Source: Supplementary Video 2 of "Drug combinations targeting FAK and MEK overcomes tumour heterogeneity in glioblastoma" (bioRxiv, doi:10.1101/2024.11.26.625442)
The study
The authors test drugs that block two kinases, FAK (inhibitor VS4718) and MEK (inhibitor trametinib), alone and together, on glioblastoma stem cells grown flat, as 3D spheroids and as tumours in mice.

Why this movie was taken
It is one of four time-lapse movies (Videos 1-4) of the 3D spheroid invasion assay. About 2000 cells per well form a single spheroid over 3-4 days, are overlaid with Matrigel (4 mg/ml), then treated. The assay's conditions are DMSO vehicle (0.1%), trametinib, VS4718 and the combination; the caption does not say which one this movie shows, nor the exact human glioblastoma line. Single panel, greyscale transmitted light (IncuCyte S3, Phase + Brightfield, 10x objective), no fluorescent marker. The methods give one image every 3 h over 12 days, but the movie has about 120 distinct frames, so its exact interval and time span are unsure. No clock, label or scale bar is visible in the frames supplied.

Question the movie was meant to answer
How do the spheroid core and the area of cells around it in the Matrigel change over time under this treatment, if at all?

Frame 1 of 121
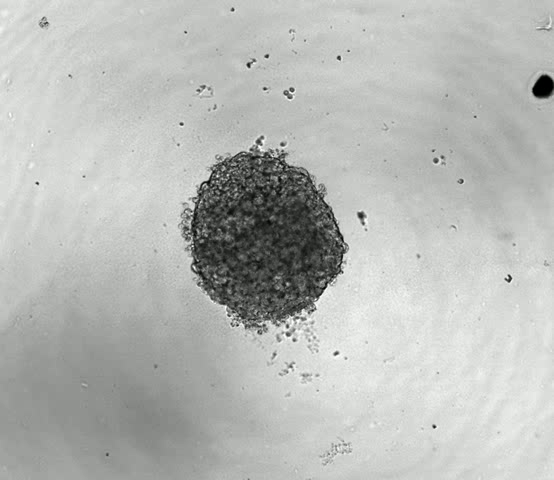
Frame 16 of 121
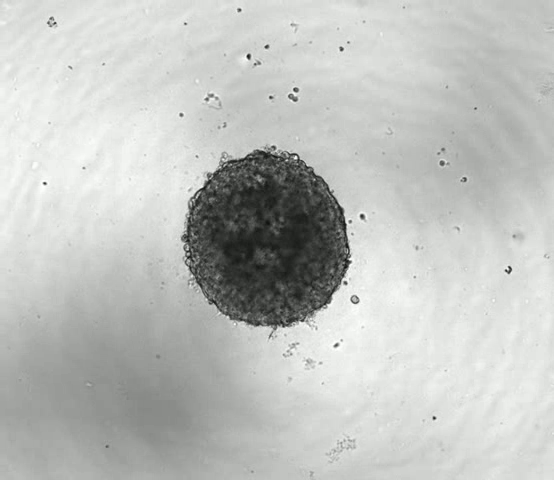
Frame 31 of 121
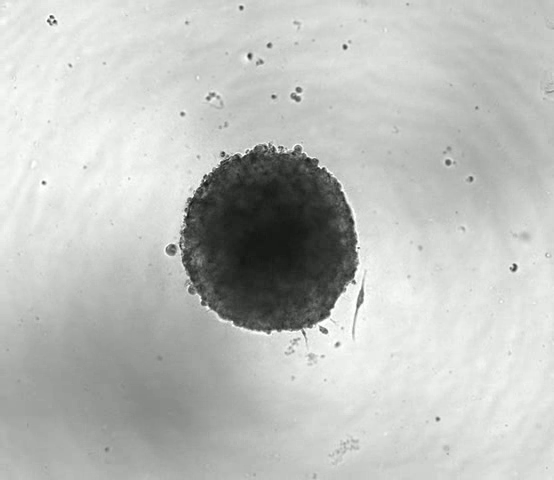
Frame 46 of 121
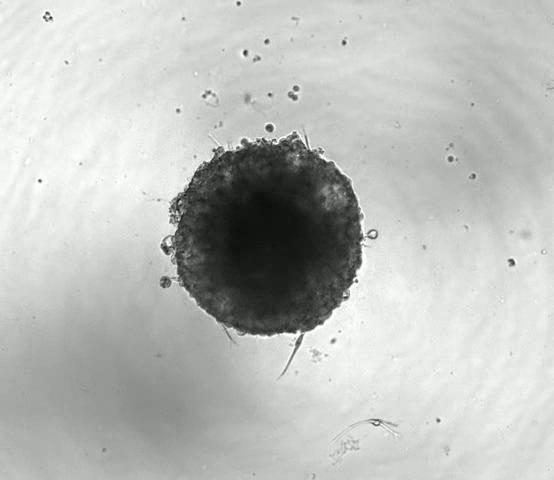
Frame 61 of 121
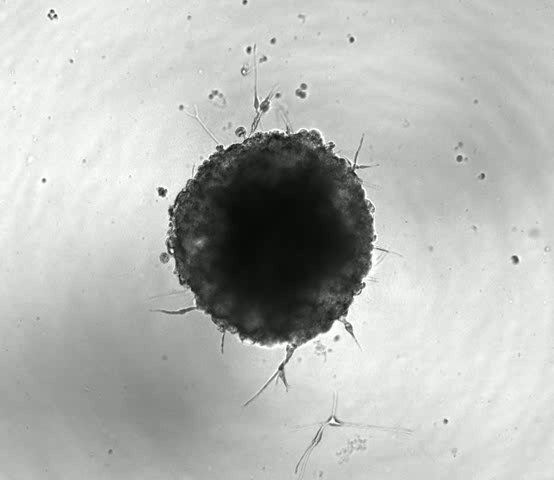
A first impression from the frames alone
Two-phase invasion: an early rim-wide burst of protrusions collapses, followed by a long quiet phase and later sustained invasion. Seen: fine radial protrusions are present at frame 7, surround much of the rim at frame 11, are mostly gone by frames 14-18, and broad protrusion returns only around frames 35-61. The mass keeps enlarging during the quiet phase, so growth and protrusion are uncoupled. Known: FAK and MEK-ERK signalling both feed adhesion turnover and motility. Inference: the collapse could be drug onset followed by adaptation, a response to fresh Matrigel, or a switch from probing to compaction. A focal-plane change at frame 11, when many loose bodies also appear, may exaggerate the burst, but detached spindle cells at frames 11-14 show some of it is real.

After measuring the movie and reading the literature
Tumour spheroid under FAK inhibitor loses, regrows spikes
One glioblastoma cell ball in a FAK-inhibitor well first grew fine spikes as untreated cells do, lost nearly all of them within about five frames, and slowly grew some again days later while it kept enlarging; the drug is the likely but unproven cause.

When a glioblastoma spheroid is overlaid with Matrigel, rim cells soon push fine spikes into the gel. In this movie, a single spheroid in the FAK-inhibitor well (VS4718 750 nM), the spikes then almost vanish and only slowly return.

That sequence is real. Strands beyond the rim average 14.0 at frames 8-10, 3.2 at frames 15-20, 2.9 at frames 21-29 and 15.3 at frames 44-60, and 9 of 9 counter settings agree without using frame 11. Focus is steady across the collapse. Frame 11 itself is inflated by 17 loose bodies. Before it, spikes are concentrated at the right and lower rim rather than all round. The core grows throughout, at about half its earlier rate after frame 13. One lone cell rounds up at frames 15-21, then re-extends and crawls away (by eye).

Whether the drug causes this cannot be tested here: dosing is unmarked, there is one well per condition, and no phospho-signal was measured in these spheroids. The companion movies help in part. Early outgrowth occurs in 4 of 4 wells. Loose bodies appear abruptly at frame 11 in 3 of 4, and growth slows at frames 13-15 in 3 of 3 drug wells. I infer that drug was probably added near frame 11, which makes the 'first phase' simply pre-drug. DMSO spikes more than double over the same interval and trametinib pauses, then climbs.

Three findings cut against a simple story. The combination well, which also contains VS4718, stalls at 18-19 strands and does not collapse, so collapse is seen in 1 of 2 FAK-inhibitor wells. DMSO was already ahead by frame 10, and its growth break lies near frame 7. The paper labels the first image 'day 0'. In favour, 2D blots show pFAK lost within an hour, so a ten-frame delay after dosing would be surprising.

The return is unexplained. Adaptation, drug loss and more rim cells all remain open. Pyk2 take-over gets no support: in 3D G7 spheroids VS4718 leaves PYK2 Y402 unchanged (Fig 7B).

Fig 6B plots the late VS4718 rise but not the early burst, which on my rough clock of 2.2-2.4 h per frame falls where its curves are flat. That FAK supports 3D invasion is known. What is left as new is a time course in one spheroid: existing spikes lost over roughly ten hours, then regrown. Replicate wells with logged dosing, z-stacks, pFAK staining and a re-dosing arm would decide it.

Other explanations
1. Focus or debris as the whole explanation: for, frame 11 is inflated and focus jumps elsewhere; against, constant focus at frames 12-20, and 9 of 9 settings show the collapse without frame 11. About 5%.
2. VS4718 present from frame 1, slow onset: for, 'day 0' label, and DMSO ahead by frame 10; against, matched core area to frame 10 and rapid pFAK loss in 2D. About 20%.
3. Normal probing then compaction: against, DMSO climbs without collapse. About 5%.
4. Well-specific accident at frame 11 (spikes torn or gel moved): for, loose bodies appear at that frame and the other FAK-inhibitor well does not collapse; against, DMSO has as many bodies and keeps its spikes, and the loss takes about five frames. About 10-15%.
5. Return by drug loss, dilution or more rim cells, not adaptation: open and not testable here.
6. Pyk2 take-over: against, PYK2 Y402 is unchanged (log2 0.0) with VS4718 750 nM in 3D G7 spheroids (Fig 7B), though that is one time point and the line in this movie is not named.

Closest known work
Nearest: PMC12114623 (opened, passages), the published version of this study: same movies, same Fig 6 text, n=3 stated, no burst or collapse in the passages read.
PMC5311912 (opened, passages): loss of FAK or its kinase activity reduces invasion of fibroblasts into dense 3D matrix. Same direction; no wash-in, retraction or recovery in the passages read.
PMC12789424 (opened, passages): FAK inhibitor PF 573228 reduces GBM20 infiltration over three days, GBM1 refractory. Same drug class and disease; no collapse and return reported in the passages read.
PMC7198577 (opened, passages): trametinib raises GBM sprouting; relevant only to the trametinib wells.
PMC9992029 (not opened; abstract opening only).
Left as new: the time course, in one spheroid, of existing spikes lost over about five frames and later regrown.

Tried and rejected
High-pass area in a ring saturated on rim texture; replaced by strand counters. The looser counter has a high floor. Focus change as the cause: rejected. Repeated or spliced frames: none but a near-identical final pair. A 72 h start was a poor fit to Fig 6B (hand-read points). Rejected from my own first draft: a collapse general to FAK inhibitor (1 of 2 wells), wells being indistinguishable before frame 11 (DMSO was already ahead in strands), and Pyk2 as favoured escape route (Fig 7B shows no change). By eye the combination rim seemed to lose spikes at frames 14-20; the count does not bear this out as a collapse.

